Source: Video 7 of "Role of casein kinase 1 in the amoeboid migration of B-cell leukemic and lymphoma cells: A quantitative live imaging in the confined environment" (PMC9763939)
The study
The authors film human B-cell leukaemia and lymphoma cell lines confined in a thin space between an agarose gel and the dish floor, track their nuclei, and test inhibitors of two kinases, CK1 and ROCK.

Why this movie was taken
It is the control for the inhibitor movies. HG-3 cells, a line from chronic lymphocytic leukaemia, are given only DMSO, the solvent used for the inhibitors, with no added chemokine. Single panel: grey is transmitted light showing cell outlines; blue is Hoechst 33342, which stains nuclei. Widefield imaging, one frame every 10 s, 120 frames; the printed clock (minutes:seconds) runs from 00:00 to 19:50. Scale bar 50 µm.

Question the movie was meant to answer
How do confined HG-3 cells behave without inhibitor, in shape, position and contact with neighbours, and how much do individual cells differ?

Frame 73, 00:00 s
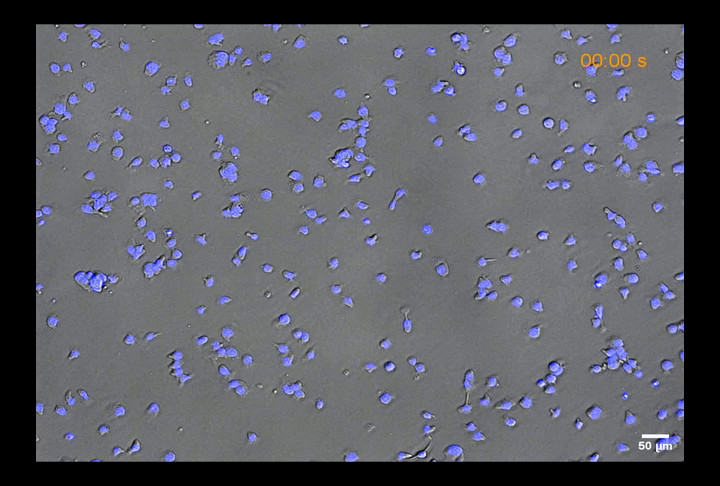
HG-3 cells, B cells from a chronic lymphocytic leukaemia, are squeezed here between agarose and the dish floor. In other confined leukocytes, actin polymerisation pushes out the front, while myosin II, activated partly through ROCK, contracts the cortex and pulls in the rear (PMC9869768). The nucleus, the bulkiest part, must be carried along, so Hoechst tracks it as a proxy for cell position. This DMSO control, without added chemokine, asks what the cells do on their own, as the baseline for inhibiting ROCK or CK1, a kinase whose inhibitors block chemotaxis and polarisation of CLL cells in other work (PMC7730698).

The population is already mixed in shape. Many cells are nearly round, with Hoechst filling most of the outline and only a thin rim of cytoplasm, as expected of lymphocytes. Others are polarised, with the nucleus beside a pointed or ruffled cytoplasmic extension, and a few carry thin processes more than a cell diameter long. One such strand spans two neighbours, possibly a retraction fibre or a lingering adhesion. Many cells sit alone, but others form pairs, chains and tight clusters, probably held by cell–cell adhesion. A few small, intensely Hoechst-bright bodies are probably condensed nuclei of dying cells. One frame cannot tell which polarised cells are moving, or which way.

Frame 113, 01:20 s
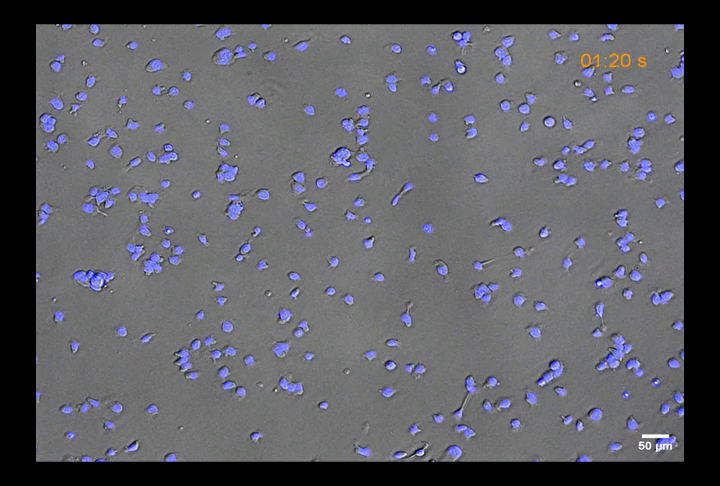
Many HG-3 cells crawl on their own within 80 s, and neighbours set off in different directions, so this is active migration without added chemokine rather than flow or drift. The faster cells carry their nuclei about one cell diameter, a speed that suits amoeboid leukocyte crawling, while some round cells barely move. That difference probably reflects how far each cell has polarised its actin and myosin.

One long-tailed cell shifts away from its process, which lengthens behind it as if the tip were stuck: probably a rear where contraction has not yet broken adhesion. The strand joining two neighbours also stretches as their nuclei draw apart, supporting a lingering adhesion or tether.

Contacts differ too. One column of cells loosens and a passing cell reaches it, while a small cluster reshapes into a tighter rosette. The largest clump stays put, so its cells are either bound firmly together or not migrating. The intensely Hoechst-bright bodies hardly move, consistent with dying cells.

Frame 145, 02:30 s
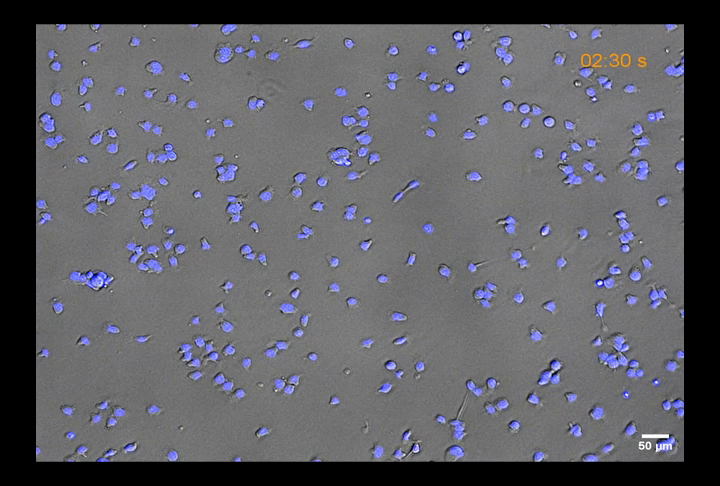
The HG-3 cells keep migrating, and the step that now stands out is the release of what holds them back. The centrally placed long-tailed cell has lost its process and become compact, so its rear probably detached and was drawn in by cortical myosin II; this agrees with the earlier idea of a delayed rear. Another tailed cell still trails its process, showing that release times differ between cells.

Cell–cell links behave similarly. In a short column beside a tight cluster, a thread stretches between two cells and is gone about 10 s later. One cell then moves away while the other joins the cluster, so contacts are broken and made within tens of seconds. The long strand between two neighbours is longer and thinner but unbroken, so it carries more strain or is fed by more membrane.

One broad nuclear patch resolves into two nuclei, probably overlapping cells parting rather than division. The largest clump stays put.

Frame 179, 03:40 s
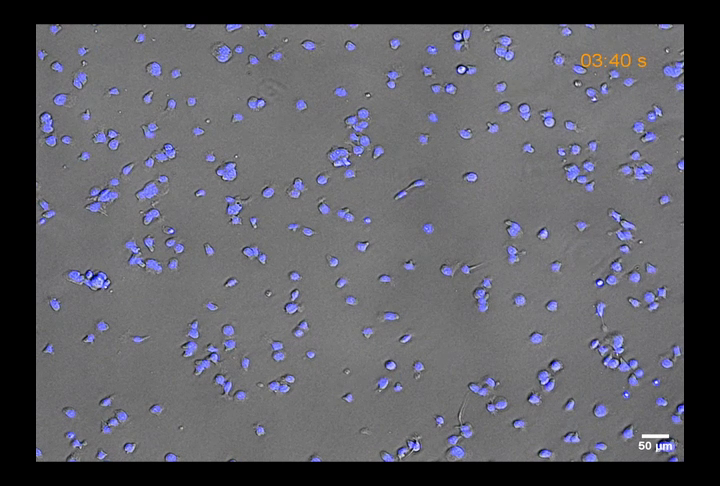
The HG-3 cells keep migrating without a shared direction, and their contacts now look reversible and driven mainly by the motile partner. In a row near two almost stationary round cells, two smaller cells crawl over, one docking on each, while the round cells barely shift. The opposite happens in a tight cluster, which opens into a short column, so its adhesions are probably weak enough for crawling cells to rearrange.

Rear release recurs: a cell in a close group trails a thin process for about 70 s, loses it by 03:20, probably by detachment and retraction, and then draws apart from its partners. Other tails persist. One tailed cell advances toward a neighbour with its process still trailing, and the tip now shifts too, so its anchorage is slipping. Another creeps along with its short tail in tow, and a nearly stationary cell keeps a fine thread fixed at its far end.

The strand between the two neighbours is now bowed as its lower partner moves, which suggests slack and weakens the idea of steadily rising strain. The largest clump remains fixed.

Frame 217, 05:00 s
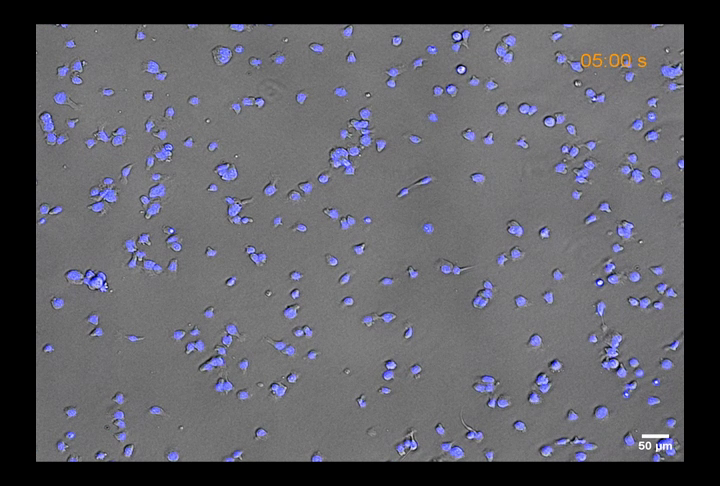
The HG-3 cells are still exchanging partners while they migrate, and contact does not necessarily stop a crawling cell. The two small cells that docked on the nearly stationary round cells creep around their perimeters while the round cells hold position. Their adhesion is therefore probably loose or constantly renewed, leaving the motile cell's actin machinery active.

The long strand has come free of its upper neighbour: within about 30 s it ends in open space as a shorter, curved process on the lower cell. Release followed bowing rather than obvious tautening, so local detachment seems as likely as overload. Meanwhile the advancing long-tailed cell reaches its neighbour with its process still attached, so rear release is not required for docking.

Elsewhere, an elongated cell leaves a small group and meets a single cell, while the group it left becomes compact. Another cell grows a thin process while its nucleus barely shifts, so not every process need be a trailing rear. The largest clump stays fixed.

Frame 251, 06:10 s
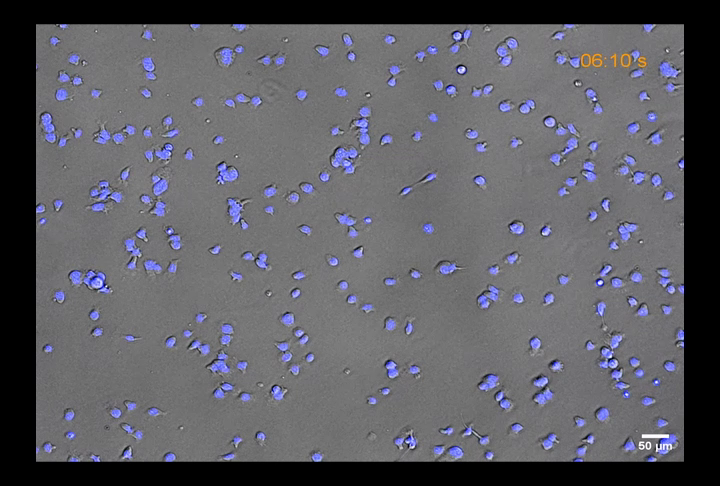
The HG-3 cells are now separating as readily as they dock. Of the two small cells docked on nearly stationary round cells, one crawls off and comes up against the next cell, while the other is still creeping around its partner. This supports the idea of loose, renewable adhesion.

Rears also shorten at a contact: the long-tailed cell closes in on its neighbour as its process shrinks, probably through cortical contraction. The curved process left by the broken strand, by contrast, is still there. The cell that carries it moves away from a small companion and pulls its base straight, while the companion sits along the shaft, so what looks like a new link between the two is the old trailing process.

A nearby slow cell that had put out a process has drawn most of it back with its nucleus almost still, so shape can change without travel. In a cluster that rearranges into smaller groups, one nucleus looks drawn out along a narrow chain, suggesting nuclear deformation, though overlapping nuclei could look similar. In a spindle-shaped pair the leading cell advances about 12 µm and its partner about 4 µm, so their thin link lengthens intact.

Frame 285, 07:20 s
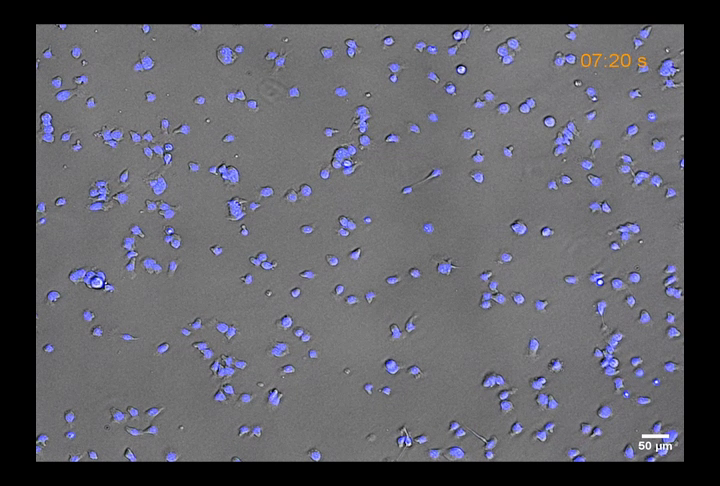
Linked HG-3 cells part ever more unevenly, as if each drives its own movement. In the spindle-shaped pair, the upper cell advances about 12 µm while the lower one hardly moves and becomes more compact, so the intact link lengthens as the nuclei draw from roughly 53 to 62 µm apart. A membrane tether drawn out by one crawling cell fits this, but a late cytokinetic bridge between daughters would look similar.

The long-tailed cell now overlaps its round neighbour so closely that the two nuclei look like one and short spikes ring the pair, yet its process survives at the edge. Near the lower border, the small companion crawls off the old strand, whose free end now lies in open space behind its carrier. Both processes outlast contact with other cells.

Contacts keep changing: two single cells converge over about 50 s and lie side by side, one compact group loosens toward an approaching cell, and another tightens into a column. An elongated cell also crawls onto a probably dying Hoechst-bright body, which stays in place.

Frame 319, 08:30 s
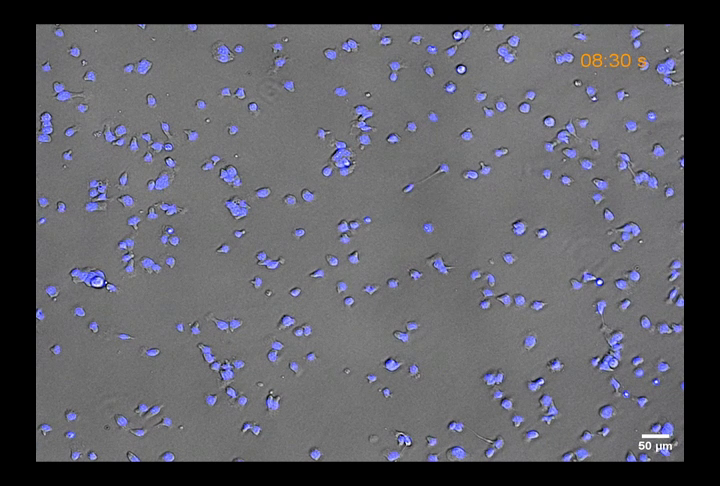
The HG-3 cells enter and leave clusters individually, so these aggregates seem to be dynamic meeting points rather than fixed units. A small cell crawls into a ruffled clump and is incorporated over about 40 s, while at the neighbouring clump another cell detaches and moves toward a nearby single cell. Elsewhere, a compact group opens into separate cells and another splits in two. This fits weak adhesion competing with each cell's own traction. The largest clump still does not disperse, but one cell is now drawing out from its edge.

The spindle-shaped pair supports one-sided pulling: the upper nucleus advances by nearly 20 µm while the lower shifts about 5 µm, widening their centre-to-centre distance from about 60 to 75 µm. Their thin link remains unbroken, leaving both a tether and a cytokinetic bridge possible.

The overlapped pair, the long-tailed cell and its round neighbour, draws out along a new axis as the tailed cell slides round its partner, its process still in place. The cell on the Hoechst-bright body crawls partly off it, so that contact shows no sign of engulfment.

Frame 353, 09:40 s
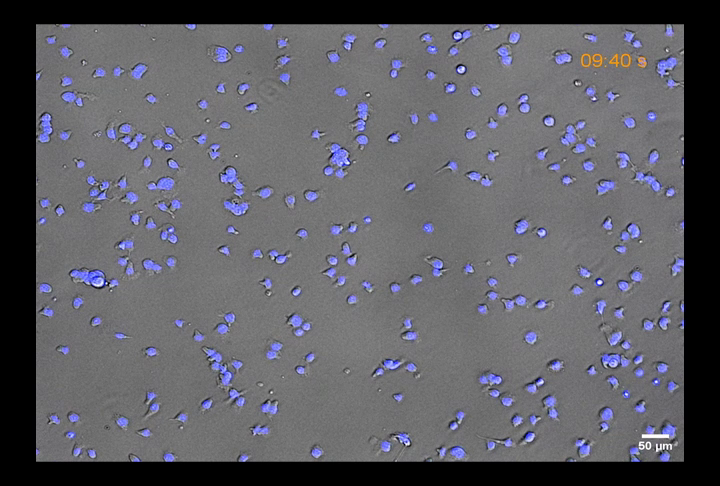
The link between the spindle-shaped HG-3 pair has now failed, and its remnant is being drawn in by the motile partner. It parts within about 40 s, beginning at or near the lower cell, which stays compact and almost still. The upper cell advances another 15 µm or so, with the link shortened to a stub behind it, so the process was probably its own trailing rear, detached and retracted by cortical contraction. This favours a tether, though a severed cytokinetic bridge is not excluded.

Clusters continue to trade cells. One cell emerges from each of the two ruffled clumps and they meet in the gap, joining the clumps into a chain, while a compact group nearby opens up. Elsewhere, two single cells close in on a neighbour from either side and form a short row, consistent with weak, renewable adhesion.

The cell that crawled onto the Hoechst-bright body is now clear of it, leaving it in place, which further weakens engulfment. The largest clump remains fixed.

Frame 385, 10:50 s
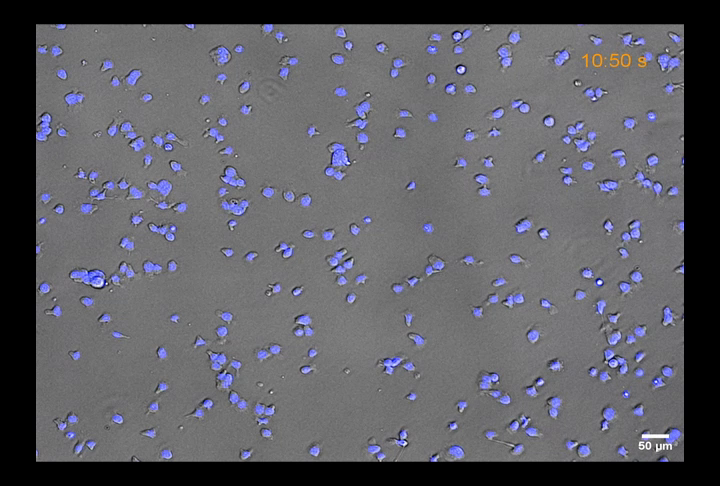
The motile partner of the former spindle-shaped HG-3 pair finishes recovering from its tether: it has crawled roughly another 15 µm and become compact, with only a short spike left of the stub, while its old partner stays put. Migration continuing as the remnant is absorbed supports a retracting rear, driven probably by cortical contraction.

The chain joining the two ruffled clumps lasts less than about a minute. The cell from the upper clump draws back into it, while the cell from the lower clump stays out and moves sideways along the reopened gap, so the exchange leaves one clump a cell short. A compact clump elsewhere opens around a bright round cell, again suggesting adhesion that crawling cells can overcome.

Cells also converge. In a row of three, the outer two close in on a nearly stationary middle cell, narrowing the row from about 90 to 70 µm. A cell leaving a small group approaches a single neighbour. Chance encounters could produce both, so neither shows attraction. The largest clump stays fixed, but the cell that drew out of its edge now stands apart.

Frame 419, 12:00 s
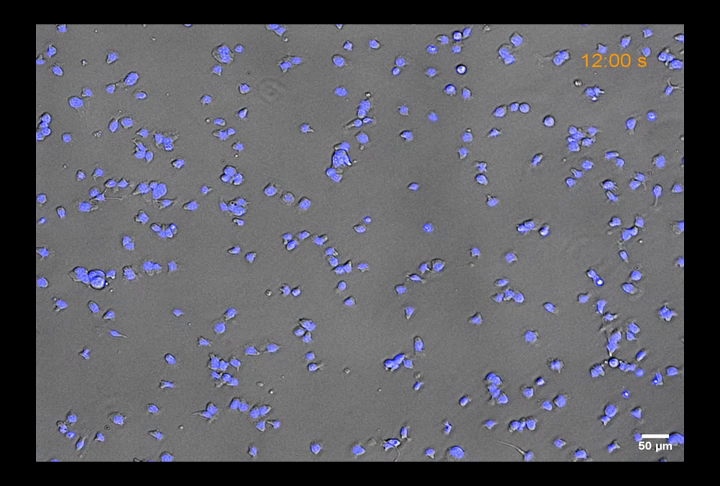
Free HG-3 cells are now rearranging into a loose chain, with several cells contributing at once. Two single cells and a nearby pair shift toward one another while a compact clump beside them opens along its edge, so within about a minute they form a curved line. Weak adhesion between independently crawling cells explains this without attraction. The row of three that had closed in supports that caution: it stays near 70 µm and its members make no tight contact.

Near the lower edge, the cell that has carried the old strand since about 04:00 moves off about 20 µm, dragging it with the far end in open space. Another cell had been sitting at that end and crawls off, so the apparent link was a temporary contact, and retraction here lags by many minutes. By contrast, a cell beside a ruffled group pulls in its broad process within about 10 s, suggesting that contraction or anchorage varies between cells.

The cell that earlier crawled off the Hoechst-bright body turns back, extends a process to it and is again in contact by 12:00, while the body stays in place. The largest clump remains fixed, and the cell that left its edge is touching it again.

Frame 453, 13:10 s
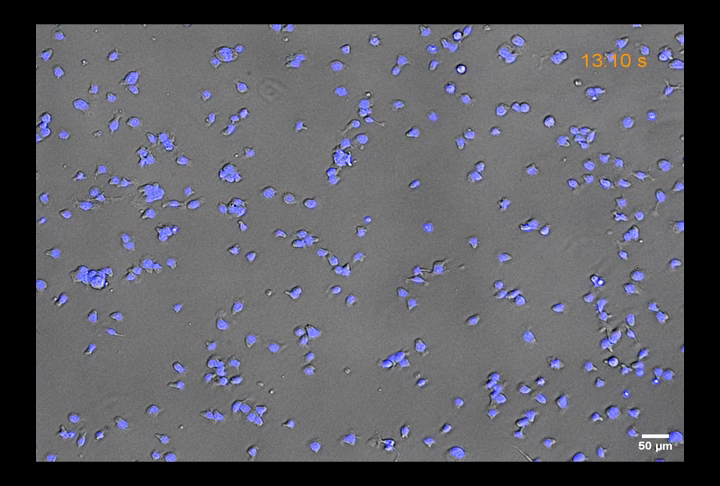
The HG-3 cells keep exchanging neighbours, with dispersal and compaction running side by side, so no population-wide trend emerges. On one side of the field a loose group spreads into a ring of separate cells. One member crawls about 20 µm toward a cell that has turned spiky, but stops short of it. Nearby, a star-shaped nuclear patch resolves into two cells, probably overlapping neighbours parting rather than division.

Elsewhere, three cells with separate outlines draw into one ruffled clump. The clump that had opened around a bright round cell goes the other way: its members keep withdrawing until that cell is left alone, unmoved. Adhesion and each cell's own traction thus seem finely balanced.

The long process near the lower edge has now shifted, its tip moving roughly 25–30 µm toward its cell, which supports delayed rear release. The cell body is leaving the field, so shortening cannot be separated from being towed.

The cell touching the Hoechst-bright body becomes more compact against it. That could be rounding at contact, and gives no clear sign of engulfment. The curved chain persists, though its members shift, and the largest clump has taken its stray cell back.

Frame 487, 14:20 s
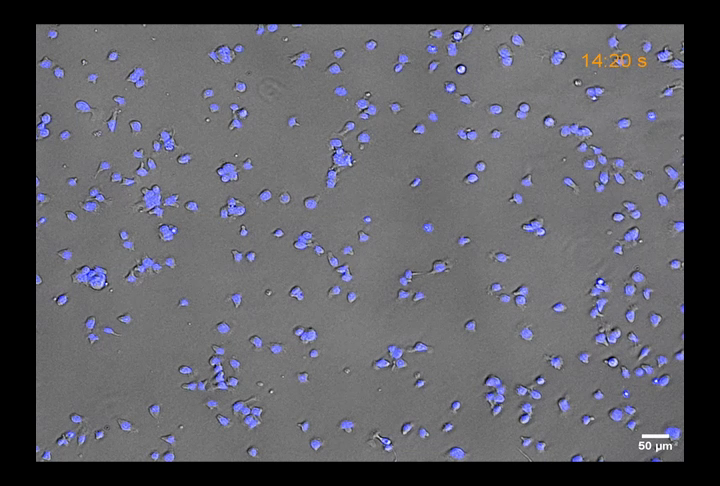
The neighbouring HG-3 groups are now merging by passing cells individually rather than moving as units. The compact cluster above the ring of separate cells draws out into a row, and from about 13:40 cells leave its lower edge, so a loose stream spans the gap by 14:20. Some ring members draw closer together meanwhile. Independent crawling with weak adhesion still explains this, though brief contact guidance is possible.

At the edge of this group, a tailed cell withdraws its long process over roughly 50 s while its nucleus barely shifts. That fits tip release and cortical contraction without rapid crawling, so retraction and travel can be uncoupled.

In the centre of the field, two neighbours separate from about 40 to 60 µm, leaving a thin link, probably another tether. A nearby pair takes in a third cell, while a clump lower down opens into a star.

A second cell reaches the Hoechst-bright body, which stays in place; its first contact persists without clear engulfment. The largest clump remains fixed.

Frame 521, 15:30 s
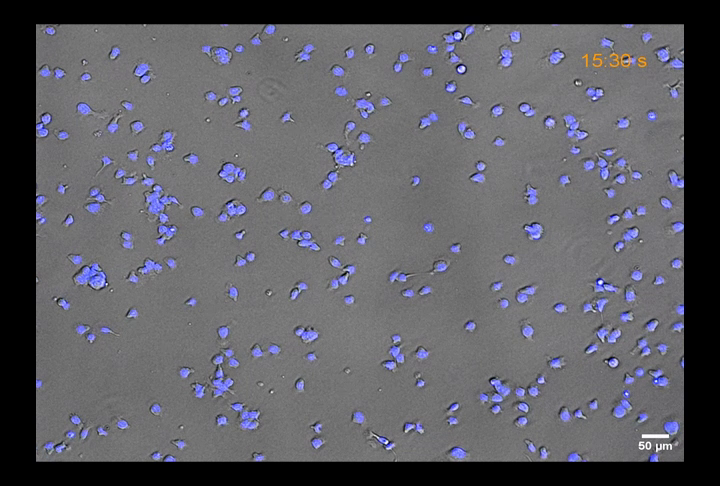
The HG-3 links formed by migration are breaking again, so the larger chains look transient, with no lasting structure. The curved chain splits: the cells that bridged its middle draw away, leaving a short row on one side and a compact group on the other. The stream toward the ring also thins as the cluster feeding it draws together and leaves one cell alone in the gap. Meanwhile a ruffled clump extends cells toward a group holding a Hoechst-bright body and all but closes the gap, and a lobed clump tightens into a rosette, so weak adhesion still appears to hold against individual traction only briefly.

Thin connections last longer. The central pair's link stretches from about 60 to 70 µm without breaking. Beneath another Hoechst-bright body, the fine thread held by a nearly stationary cell since the opening minute is again in view after neighbours crawled across it. Elsewhere a cell advances roughly 10 µm while its tail tip hardly shifts, again suggesting a rear still anchored.

One cell beside that Hoechst-bright body elongates away from it while the body stays put, again without clear engulfment. The largest clump remains fixed, though a single cell crawls up close to it.

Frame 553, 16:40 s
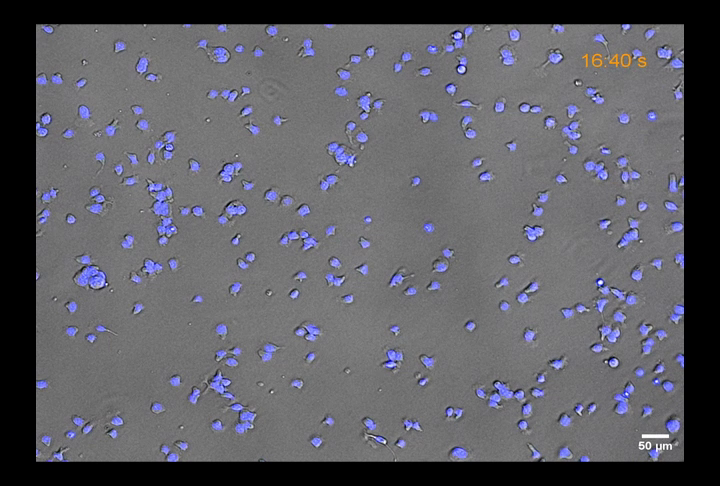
The HG-3 cells keep resolving their tethers, and the central pair's link now breaks while both partners move little. One partner retains a short process pointing toward the gap and the other is joined by an incoming cell. Local detachment followed by cortical contraction probably explains this better than a final strong pull. A tailed cell elsewhere likewise loses its long process with its nucleus nearly stationary, but the fine thread beneath the Hoechst-bright body persists, so tether lifetimes differ.

Contacts continue to turn over. A close pair above a lobed clump separates into two cells, while a nearby group lines up into a compact column. A cell leaves the group beneath the Hoechst-bright body, closing its gap to a single neighbour from roughly 50 to 25 µm. The elongated cell beside that body shifts away toward another neighbour, again without clear engulfment.

The largest clump stays put as the single cell beside it comes up against its edge, with no sign yet of incorporation.

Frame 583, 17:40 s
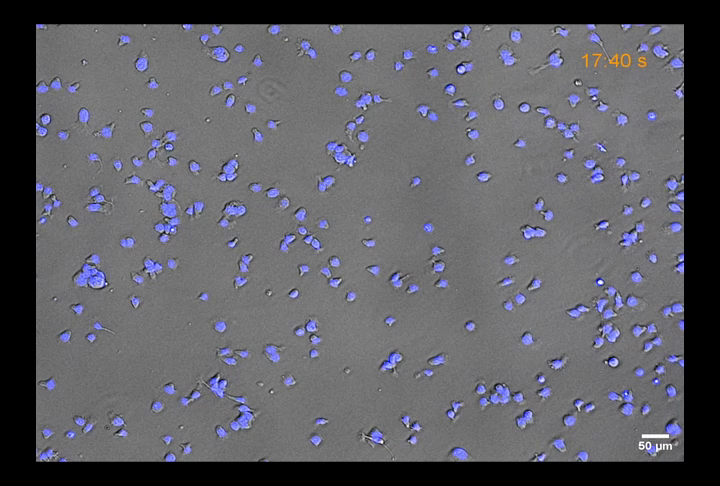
The HG-3 cells again convert close contacts into thin tethers as they pull apart, this time between two ruffled clumps near the lower edge. A cell that has slid out of the upper clump comes to bridge the gap, then from about 17:10 shifts toward the lower clump and draws out a thin link to the upper one, which is still unbroken at 17:40. That fits a rear or adhesion released more slowly than the body advances. On the upper clump's other side, a process that met neighbouring cells now ends in open space, so that contact has let go.

Nearby, a compact group opens as one member moves out toward a single cell, while another single cell halves its gap to a pair, from roughly 50 to 25 µm. Near the upper edge, a cell extends long processes with its nucleus almost still, so shape change and travel remain separable.

The cells next to the Hoechst-bright body have moved off and left it in place, again arguing against engulfment. The cell touching the largest clump shifts along its edge without clearly joining it.

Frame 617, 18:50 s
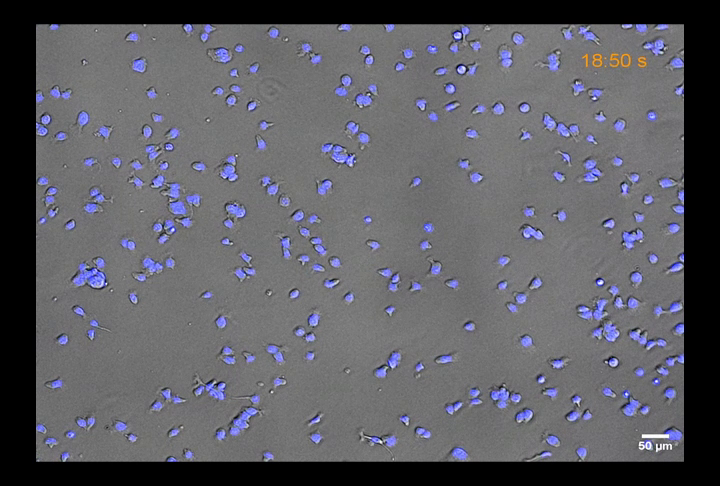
The bridging HG-3 cell between the two ruffled clumps pulls farther from the upper one, probably exhausting its tether. It travels about 20–25 µm sideways while the link lengthens, then by 18:50 the process appears to end just short of that clump. This fits traction from the moving cell outlasting a weak attachment. The lower clump meanwhile draws out into a diagonal row.

Near the upper edge, a cell that carried a process about 35 µm long has withdrawn it, leaving short spikes, while its nucleus hardly shifts. Cortical contraction can therefore still reshape a cell without moving it. A tailed cell elsewhere shifts slightly with tail and body together, so its rear is slipping rather than firmly anchored.

A central column of three spreads from roughly 60 to 85 µm as its outer members leave in opposite directions. One broad nuclear patch resolves into two, probably overlapping neighbours parting. The largest clump stays fixed, its visitor still at the edge.

